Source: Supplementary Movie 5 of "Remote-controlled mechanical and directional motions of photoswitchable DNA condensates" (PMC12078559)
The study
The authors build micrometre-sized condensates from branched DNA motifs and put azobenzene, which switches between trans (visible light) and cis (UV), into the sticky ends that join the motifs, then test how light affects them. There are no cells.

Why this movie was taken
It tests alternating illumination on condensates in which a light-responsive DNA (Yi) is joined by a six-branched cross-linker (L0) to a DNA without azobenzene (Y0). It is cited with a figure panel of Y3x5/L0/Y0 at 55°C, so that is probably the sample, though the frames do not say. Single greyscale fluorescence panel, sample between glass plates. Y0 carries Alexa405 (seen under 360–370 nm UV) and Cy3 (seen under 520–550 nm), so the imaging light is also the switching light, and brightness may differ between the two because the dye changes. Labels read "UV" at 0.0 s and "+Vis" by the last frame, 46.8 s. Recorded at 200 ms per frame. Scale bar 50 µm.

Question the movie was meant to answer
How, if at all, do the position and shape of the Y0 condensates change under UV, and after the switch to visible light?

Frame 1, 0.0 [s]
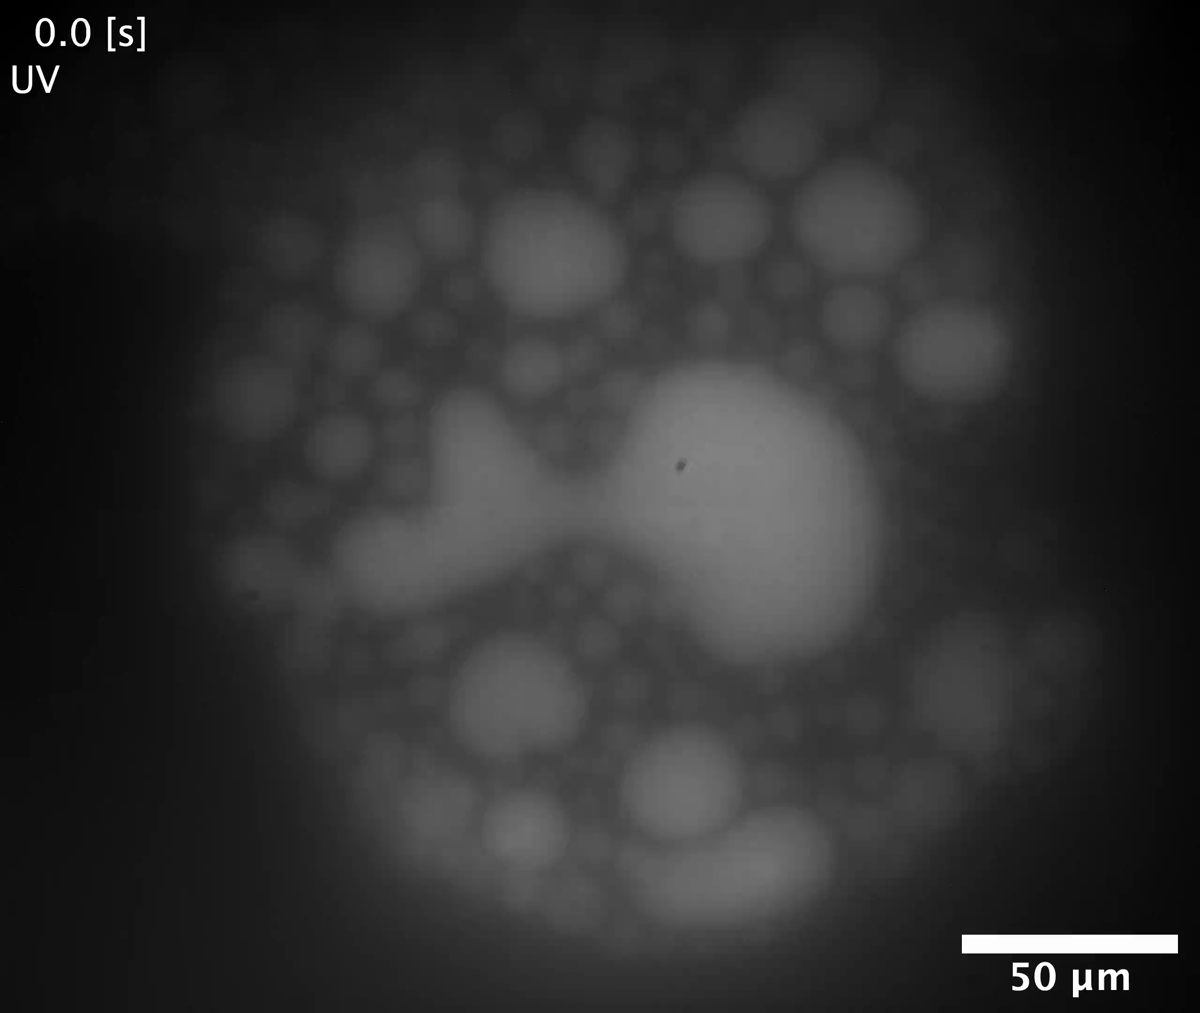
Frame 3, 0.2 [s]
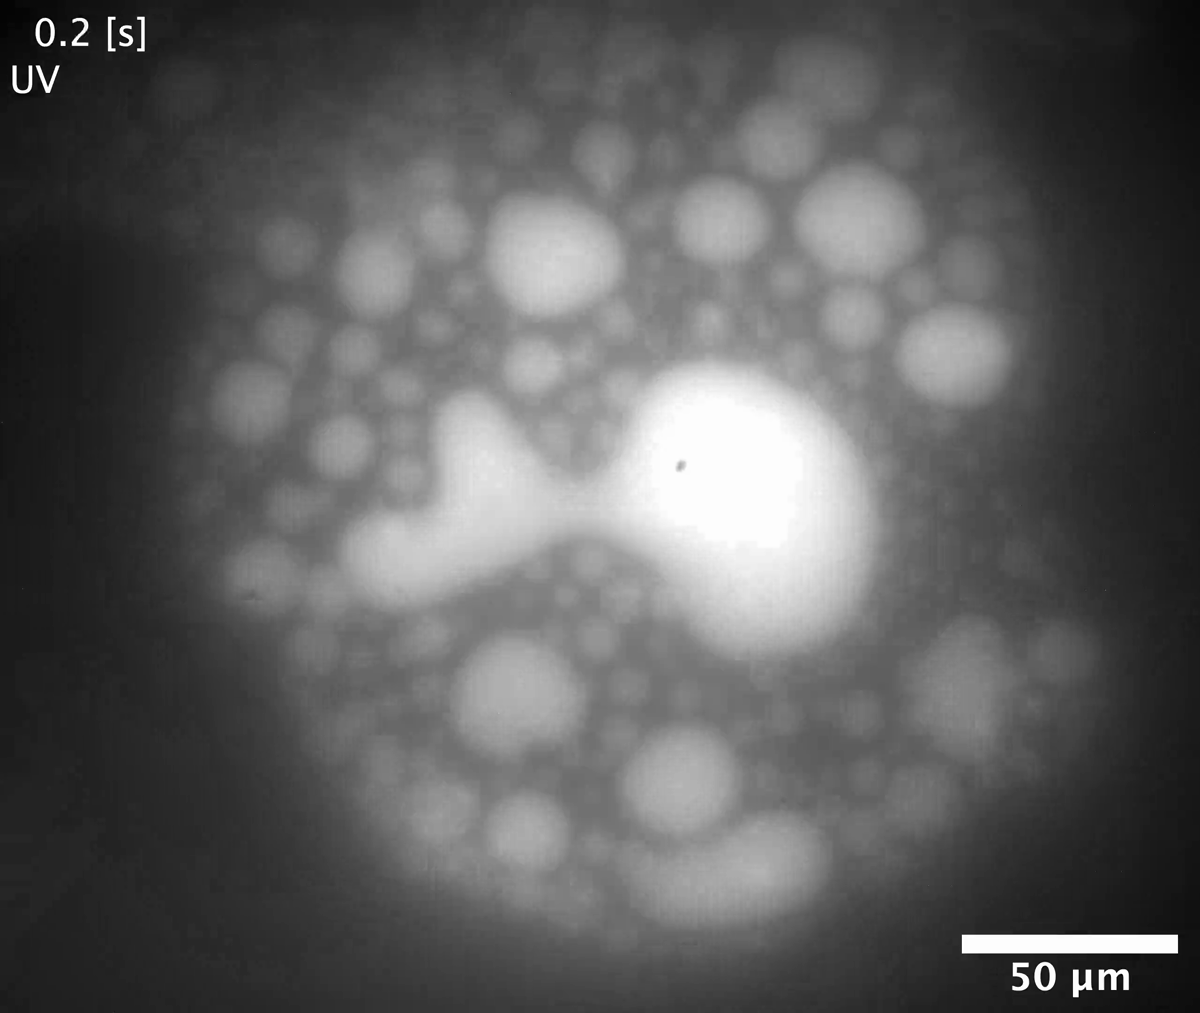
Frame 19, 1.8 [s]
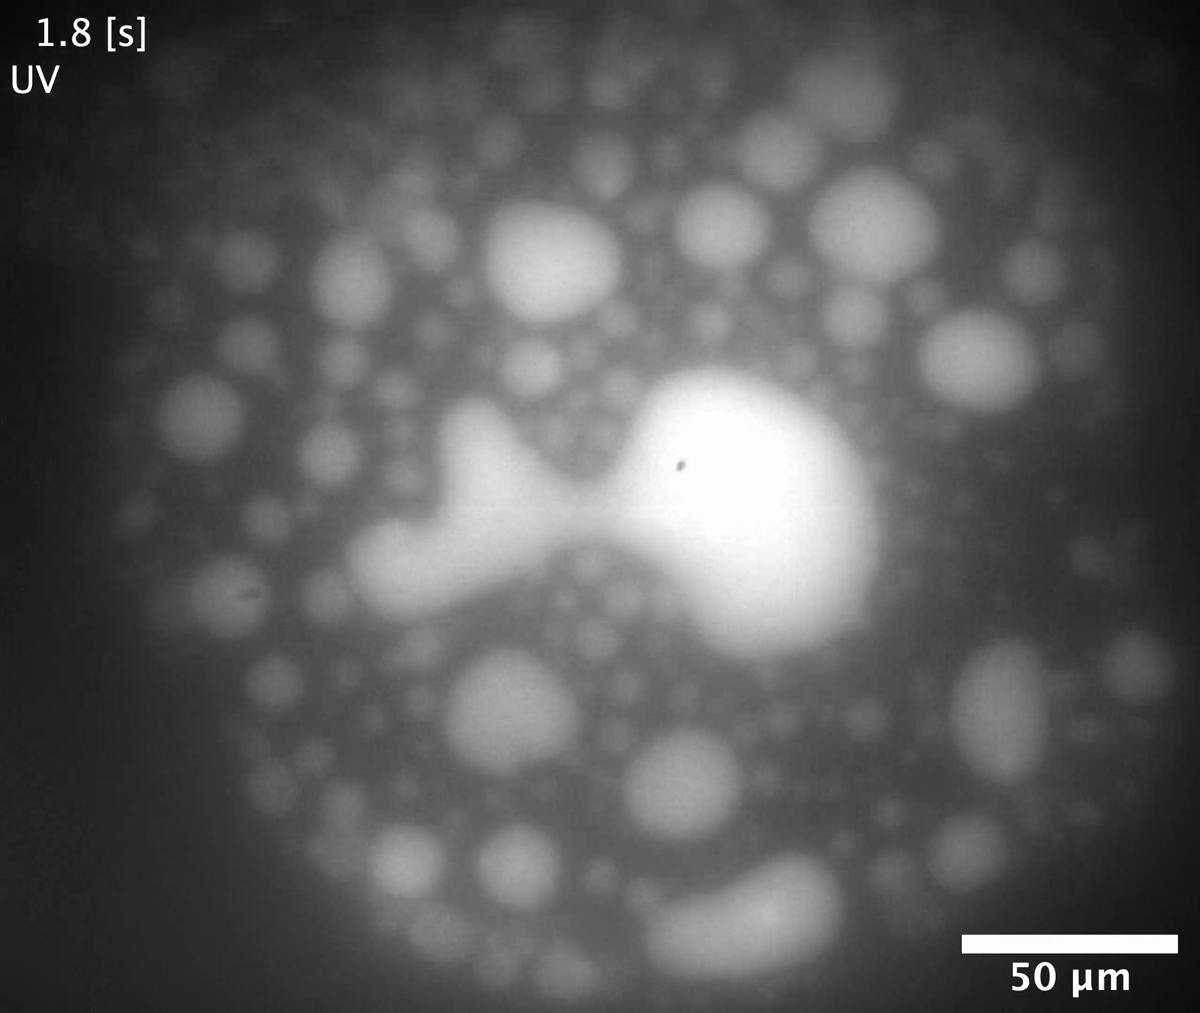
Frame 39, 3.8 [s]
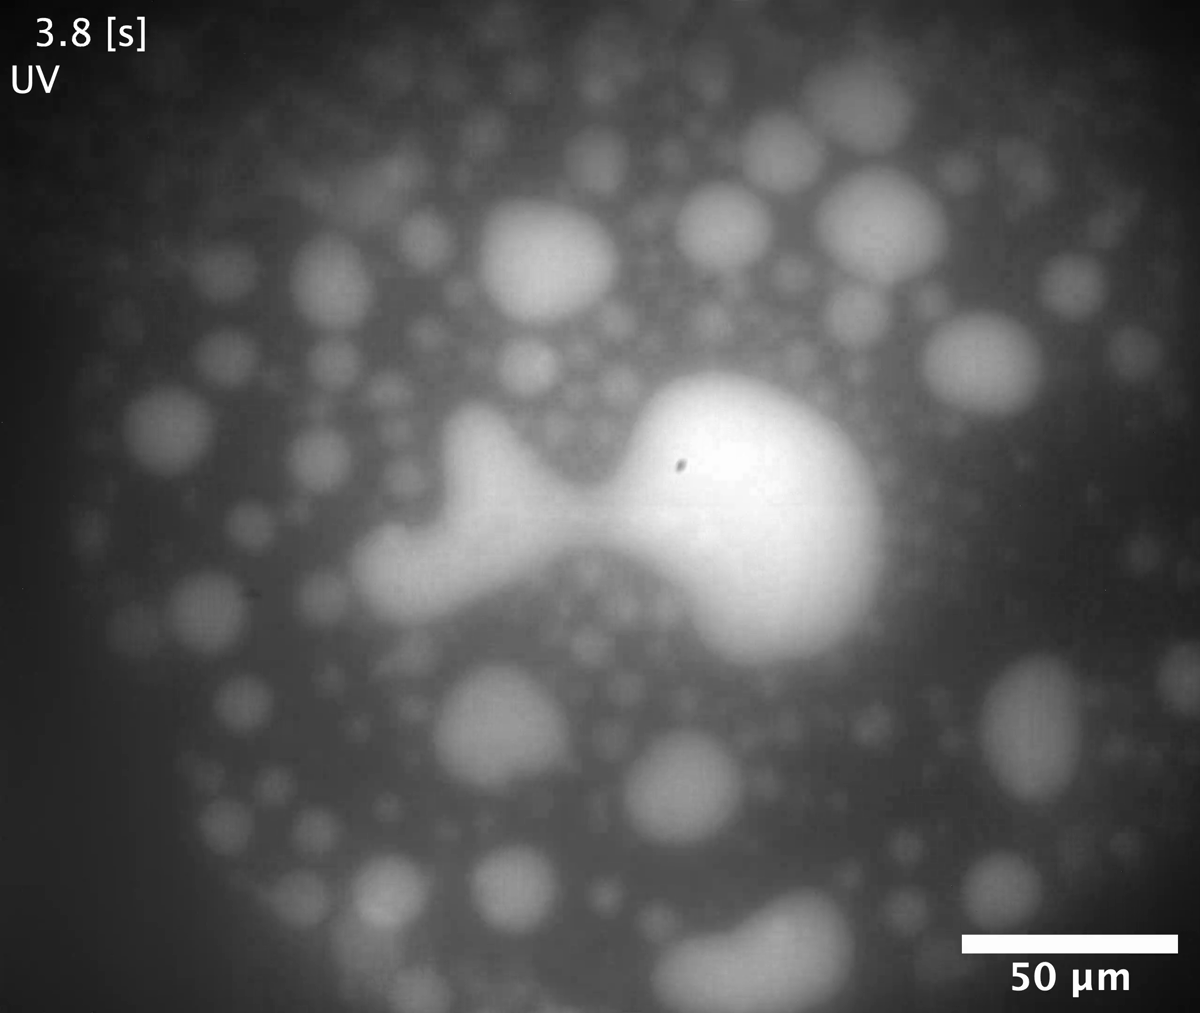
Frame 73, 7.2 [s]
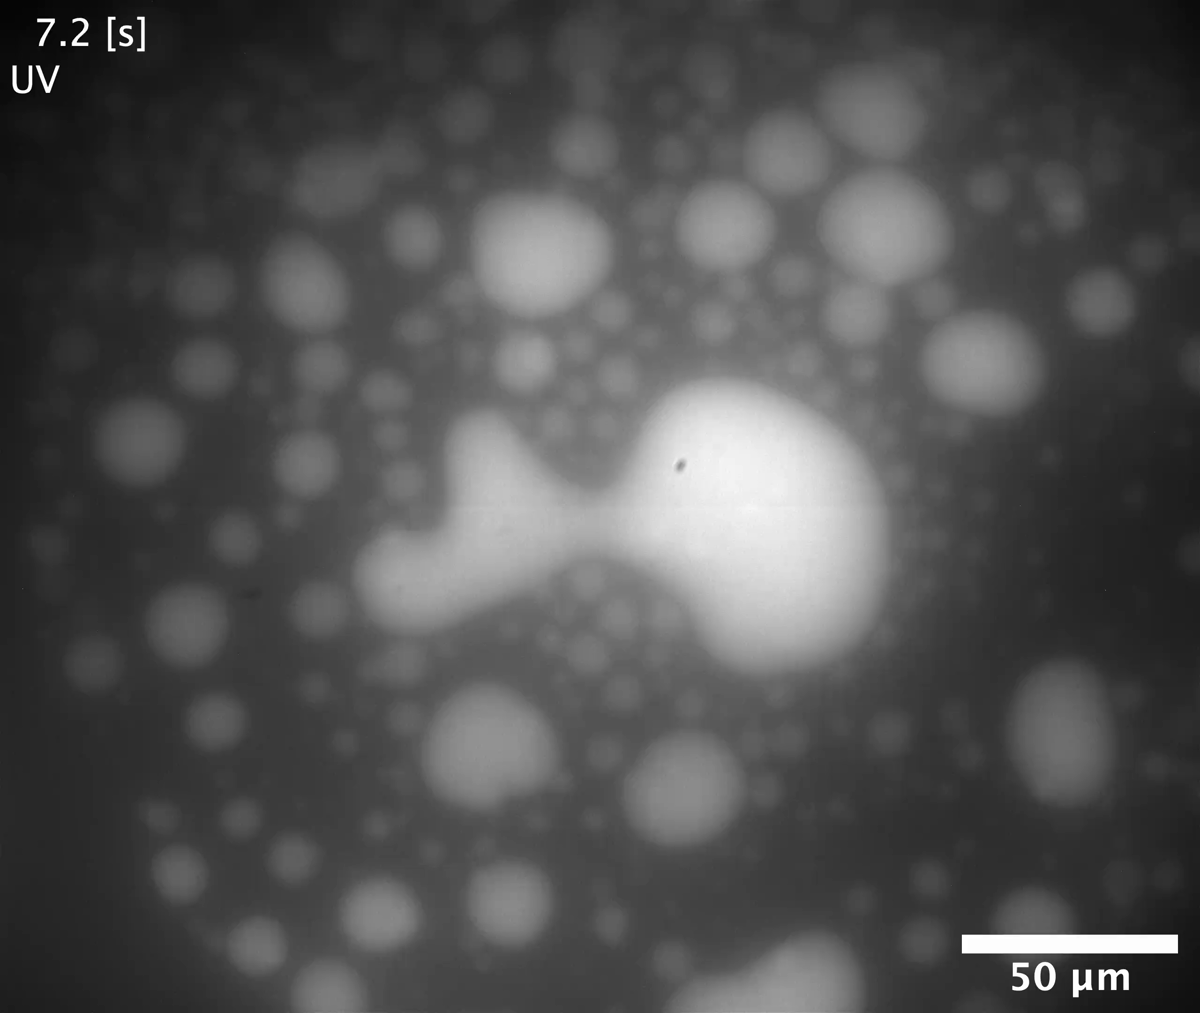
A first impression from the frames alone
Spreading and gathering follow different time courses: UV spreading is fastest at once and decays, whereas visible-light gathering holds a steady rate for seconds before easing. Frames: under UV the flank Y0 droplets move within a few tenths of a second, at their highest speed first, and slow continuously. Under visible light the field shrinks at a nearly constant fractional rate to about 7.4 s and only then decays. Established: a passive viscous body relaxing to a new shape normally decays from the start. Inference: the UV phase looks like sudden release of a strained or taut state. The steady visible phase suggests a rate limit, such as cis-to-trans conversion still in progress, tension building as bonds re-form, or the moving edge of Yi on the glass. The two light steps would then not be simple reversals of one process. The unrecorded gap and the uneven start of each illumination limit the comparison.

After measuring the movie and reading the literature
Steady gathering in one movie, not in repeats
In this one recording DNA droplets spread fastest early under UV and then slow, whereas under visible light they gather at a steady rate for about four to five seconds before slowing; but none of six gatherings in the paper's repeat-cycle movie of the same mixture clearly repeats the steady rate, and four clearly slow from the start.

The tests that would settle the cause (light-intensity and UV-dose series, absorbance) were not possible here, and the replicate movie speaks against the general claim.

Under UV, droplets of azobenzene-free DNA are carried apart as the light-sensitive DNA around them falls apart; under visible light that DNA re-binds and draws them back. The first reader saw different time courses for the two motions.

In this single recording that is right. I tracked 26 droplets under UV and 32 under visible light and removed common drift. UV spreading holds near 4 % per second for about a second and then falls: 3.85, 2.80, 2.00, 1.43 over four seconds. Its rate at 4-6 s is 0.33 (0.28-0.42) of that at 0-2 s. Gathering stays at about 1.5-1.7 % per second for 4-5.5 s; the same ratio is 0.92 (0.87-0.98). All flanks share this, the lower one easing soonest. The lamp's rise takes one frame. The reader's 7.4 s is too late.

Movie 6 cycles the same mixture at the same temperature under the same stated light. Of its six visible phases none clearly repeats the plateau. In the first four, tracked droplets start at 4.6-5.2 % per second and halve by about 3 s, with time constants of 4.1-4.6 s. The fifth depends on the method, and the sixth is flat but barely moves. Against this, a cruder edge measurement shows the first visible phase nearly flat initially. Spreading slows in four of six UV phases (one unreliable, one without spread) and in Movie 3, another mixture. So a steady rate is not inherent to visible light, and a fixed photoconversion limit is unlikely to be the only cause. A taut state cannot be told from ordinary relaxation.

History and size both differ here. UV lasted 18 s plus an unrecorded gap, in which the authors imaged FAM and phase contrast, and the field overruns the frame. Gradual re-association after long UV is my leading inference, at about 30 %. It is weak: UV of 3 to 7 s makes no visible difference in cycles 1-4, the flat sixth phase follows a short UV, and dose is confounded with fatigue and size.

The paper already states that speeds are asymmetric and attributes this to re-association needing random encounters. Its kymograph shows Movie 6 gathering steep and then flat. I found no rate law. Fast loss and slow recovery are known in DNA nanostar condensates (PMC10907372). What remains new is one near-constant gathering phase: a lead, not a finding.

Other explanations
Probabilities overlap because mechanisms can combine.
(1) Fixed photoconversion limit as sole cause (about 15%): for, a steady rate is what a slow conversion could give; against, tracked Vis 1-4 in Movie 6 gather at once at 4.6-5.2 %/s under the same stated light. No intensity series.
(2) Size or boundary (about 30%): the main field is larger (outer-half median radius 452 px against 304-338 px) and overruns the frame, so slower diffusive or poroelastic relaxation may apply; decay 11-15 s against 4-5 s. Against: inner and outer droplets both contract from the first bin with no visible inward wave. The real edge is out of frame, so it cannot be excluded.
(3) Artefact (about 5-10%): drift is removed and the brightness rise takes one frame; focus change and projection remain possible.
(4) Light and handling in the gap (about 20% contributor): Fig. 5h shows FAM and phase-contrast images between UV and Vis; FAM excitation is 460-495 nm, within the visible switching range. Pre-conversion is inference.
(5) Taut state released by UV: fits a fast start, but so does any first-order relaxation, and Movie 6 Vis phases also start fastest. Not distinguishable.
(6) Contact-line limit of Yi on glass: the Yi edge is not in this channel; untestable.

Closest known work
PMC12078559 (source, opened): same movie; reports asymmetric spread/collect speeds with a re-association explanation, no rate law. PMC10907372, Dynamic control of DNA condensation (opened by keyword passages): DNA nanostar condensates dissolve in under 2 min while regrowth is slow, driven by nucleation, coarsening and coalescence, and non-monotonic in activator. Same: fast loss and slow, condition-dependent recovery of sticky-end networks. Different: strand displacement, minutes, droplet size rather than tracer flow. PMC6415373, deformation kinetics in azobenzene LC networks (search listing only). Left as new: only the 4-5 s near-constant gathering rate in one recording and its absence in tracked Movie 6 Vis 1-4. Four searches found no report of it; that is a limited search.

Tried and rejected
Edge-area thresholding in Movie 6 jumps where threshold or label changes, so tracking was preferred; its Vis 1 and Vis 2 values disagree with tracking and are reported above as contrary evidence. Forward tracking of Movie 6 UV phases kept few, mostly central droplets and gave UV2 a level rate (3.14, 3.23 %/s), unlike backward tracking (12.6, 8.78 %/s; 108-197 droplets); the UV2 law is therefore less secure than UV3-UV5. UV1 starts saturated and its rates (3.9, 10.6, 9.2 %/s by tracking, against 12.3, 7.0, 4.3 by edge) disagree, so it is not used. UV6 showed no spread. Movie 6 was decoded every third file frame, so plateaus under about 0.5 s cannot be judged. The first tracking run produced no output. Movie 2 has no comparable tracers; Movie 4 (collapse) was not measured. Re-measuring the Movie 6 edge by a second method was not done: one call was shown as left and it was kept for filing.

